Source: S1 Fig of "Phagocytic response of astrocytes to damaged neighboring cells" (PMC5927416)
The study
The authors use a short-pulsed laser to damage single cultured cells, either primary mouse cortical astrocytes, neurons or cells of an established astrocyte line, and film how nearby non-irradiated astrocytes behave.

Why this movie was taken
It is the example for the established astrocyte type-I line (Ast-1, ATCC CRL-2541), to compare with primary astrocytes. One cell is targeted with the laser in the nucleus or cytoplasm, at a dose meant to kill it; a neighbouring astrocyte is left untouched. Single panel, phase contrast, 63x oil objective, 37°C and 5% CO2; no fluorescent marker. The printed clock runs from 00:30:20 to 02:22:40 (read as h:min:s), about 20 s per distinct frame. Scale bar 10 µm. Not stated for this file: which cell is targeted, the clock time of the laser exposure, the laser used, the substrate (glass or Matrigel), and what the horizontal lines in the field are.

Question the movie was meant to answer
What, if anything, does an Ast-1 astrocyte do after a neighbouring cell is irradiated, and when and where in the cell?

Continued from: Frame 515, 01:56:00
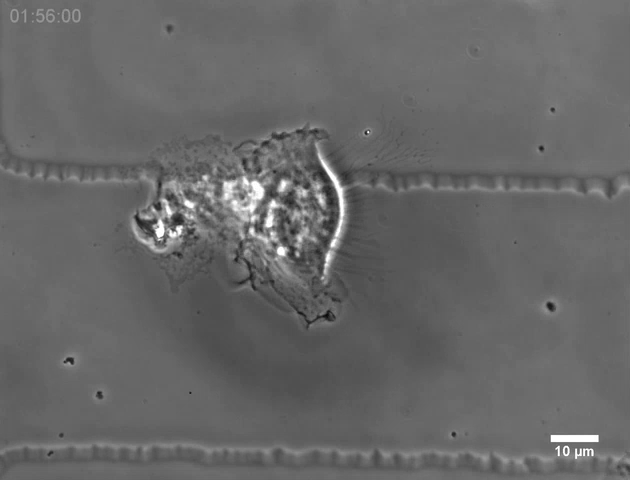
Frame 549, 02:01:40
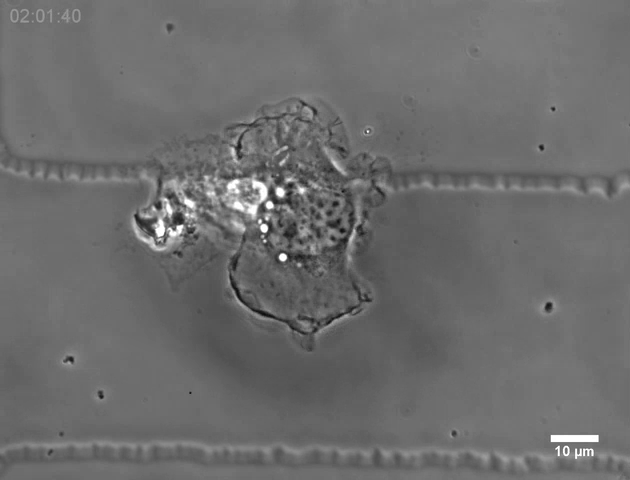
The surviving Ast-1 cell reverses its contraction and re-spreads around nearly its whole free perimeter. Smooth-rimmed lamellae emerge on both flanks by 01:57:00 and gain roughly 6 to 8 µm by 01:59:40, slowing as radial folds appear. The rear joins in: veils pass its phase-bright edge from 01:57:40 and become ruffled by 01:59:00, re-entering ground lost during the retreat. Actin assembly, probably Arp2/3-driven, has spread as rear tension eased. The nucleus stays where the contraction left it, so the cell body keeps a few micrometres of ground toward the dead neighbour.

By 02:00:40 the flank rims have folded into ridges almost together, perhaps because membrane tension or a cell-wide rise in contractility halts assembly. Thin sheets behind the ridges keep much of the gained area.

The nucleus becomes sharply outlined and the rear halo fades, consistent with flattening. The lower lobe's striations vanish too, favouring wrinkles over stable bundles. The bright pockets along the target-facing side of the nucleus round up into vacuoles of up to 2 µm, as expected of newly sealed macropinosomes; thinning of the cell also makes them clearer. Narrow pockets in the upper lamella may be further uptake. The target remains inert and unengulfed.

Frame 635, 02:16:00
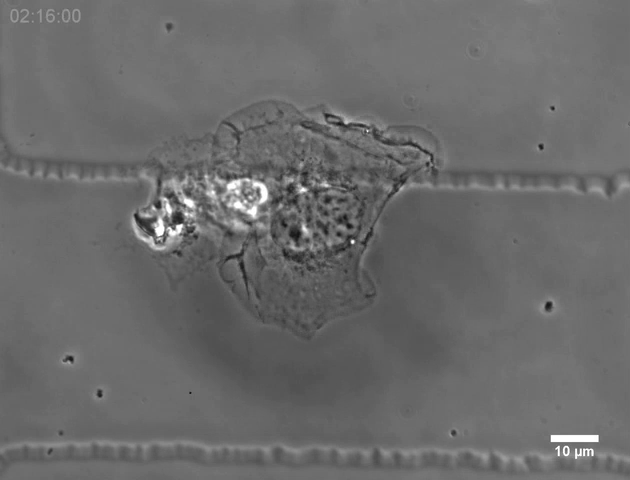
The surviving Ast-1 cell consolidates its re-spreading, with its main gain away from the dead neighbour and its fluid uptake now modest. The outer upper corner extends about 10 µm, mostly by 02:09:00, then holds while small rounded veils form and fold along it. Adhesions probably anchor this lobe, and by the end the rear margin between it and the lower lobe is straight and dark rather than thick and haloed, consistent with a taut but flatter cell.

The upper lamella spreads, folds into a ridge by 02:11:00 and spreads again. Lower veils alternate between the target side and outer side, with little net advance. The nucleus barely moves, so this is reshaping rather than migration.

The vacuoles facing the target shrink away almost completely by 02:09:00, as expected of maturing macropinosomes. A pocket at the base of an outer ruffle at 02:09:00 probably gives rise to the vacuole of nearly 2 µm beside the nucleus at 02:11:00, which shrinks to about 1 µm. That uptake lies opposite the target, which remains inert and unengulfed.

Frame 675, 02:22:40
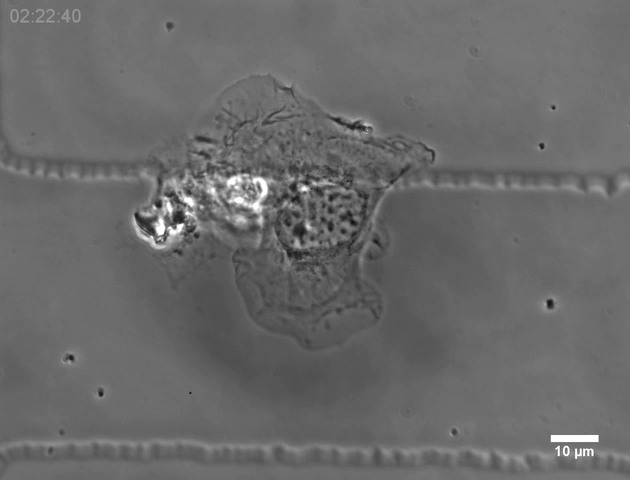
The surviving Ast-1 cell ends the movie alive, spread and still cycling its edges, with little displacement in this interval. Its whole upper lamella folds into a phase-bright ridge by 02:18:20. New actin-driven protrusion then passes the ridge and, by 02:21:40, advances about 5 µm beyond its starting edge above the contact. The lower lobe lags behind: its target-side veil retracts by 02:19:20, its rim folds by 02:20:20, and a new sheet emerges by 02:21:40. Local assembly and contraction therefore seem to alternate on different schedules at each flank. Small rear veils come and go, while the nucleus shifts only about 1 µm.

The small vacuole beside the nucleus disappears, and an angular pocket at the rear leaves no clear vacuole, so large-scale uptake remains subdued.

After about 110 minutes, the survivor's nucleus lies about 5 µm from its pre-injury place: it was drawn away by 8 to 10 µm at injury and has since moved back beside the dead neighbour, in several steps. That neighbour is contacted and pulled but not engulfed. The early shortening best matches injury timing; with little pre-injury baseline, later ruffling and macropinocytosis cannot be attributed to it.

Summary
Ast-1 astrocytes balance actin-driven protrusion, adhesion and actomyosin contraction, and here one cell does so beside a fatally injured neighbour. The target, still protruding at 00:32:40, is disrupted by 00:33:00, loses its ruffles and never recovers motility. Within 40 s the survivor's contact edge retreats about 7 to 8 µm and its lower lamella collapses, probably by elastic recoil, active contraction or both. Ruffling resumes by 00:35:00 and appears beside the contact from about 00:37:00, while the far side withdraws until about 00:45:00.

The cell then re-spreads and cycles its edges in many directions. Folding ruffles repeatedly give rise to phase-bright vacuoles that round up, often move inward and shrink, consistent with macropinocytosis; several form directly against the dead cell. Further contractions follow, the largest at 01:52:20–01:55:00, when the outer tail loses about 18 µm, most of it within 20 s, and the cell compacts against the dead neighbour. It re-spreads from 01:57:00 and ends at 02:22:40 alive, with broad lamellae. Its nucleus, drawn 8 to 10 µm away at injury, has by then returned to about 5 µm from its starting place. Large-scale uptake becomes less evident late on.

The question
The movie answers partly. The survivor shortens at 00:33:00–00:33:40, immediately after visible injury, with its contact edge and nucleus moving away from the injury. Protrusion returns at its lower flank by 00:35:00 and beside the contact by 00:38:20. By 00:45:00 its far side has withdrawn, with ruffles at both ends of the contact and vacuoles beneath them. This bias is temporary: lamellae also spread away from the target by 00:54:40 and later. The cell body nevertheless regains the ground beside the target, in steps. No engulfment of the whole corpse is shown through 02:22:40; uptake of small debris in the vacuoles can be neither seen nor excluded.

The early shortening is the best-timed response. A calcium signal is a plausible trigger: in other work on this line, cells attached to a laser-killed neighbour showed an immediate calcium transient, whereas firing the laser beside cells did not evoke one (PMC7481337). Calcium is not reported here. Cause remains uncertain for later ruffling and uptake, because the laser time is unstated, pre-injury baseline is short, and this single pair has no unirradiated control.

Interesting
1. Ruffle folds become vacuoles repeatedly (00:45:40–00:47:00, 01:12:40–01:14:40, 01:35:00–01:35:40), including right beside the corpse (01:19:40–01:23:20, and probably 01:55:20–01:59:20). This could retrieve membrane or sample material leaked by the target. Shrinkage fits macropinosome maturation, which in macrophages depends on ion efflux (PMC9203271). I am confident of macropinocytosis, but not of its purpose or trigger. Fluorescent dextran, an inhibitor such as EIPA and unirradiated pairs would test it; labelled target cytosol would reveal transfer.

2. The survivor contracts abruptly about 80 minutes after injury, with folds gathering near the contact before the rear lets go, then re-spreads. The event is clear; its cause is not. It could be spontaneous contractility or a delayed signal from the target. Calcium and RhoA reporters, myosin inhibition and long control recordings would separate these.

3. The survivor stays against the corpse, which appears to stretch early and is pulled about 4 µm aside at 01:18:20–01:20:40, then swings back by 01:28:40, yet it does not engulf it. In the same study's film of a primary astrocyte, the responder crawls to a detached, rounded corpse and surrounds it, so cell type, or how flat and attached the remnant is, may matter. Persistent adhesion without effective phagocytic recognition is possible, with moderate confidence in the mechanical link and low confidence in the recognition failure. Cadherin labelling and traction force microscopy would test adhesion; annexin V, phagocytic-receptor labelling and longer filming would test recognition.

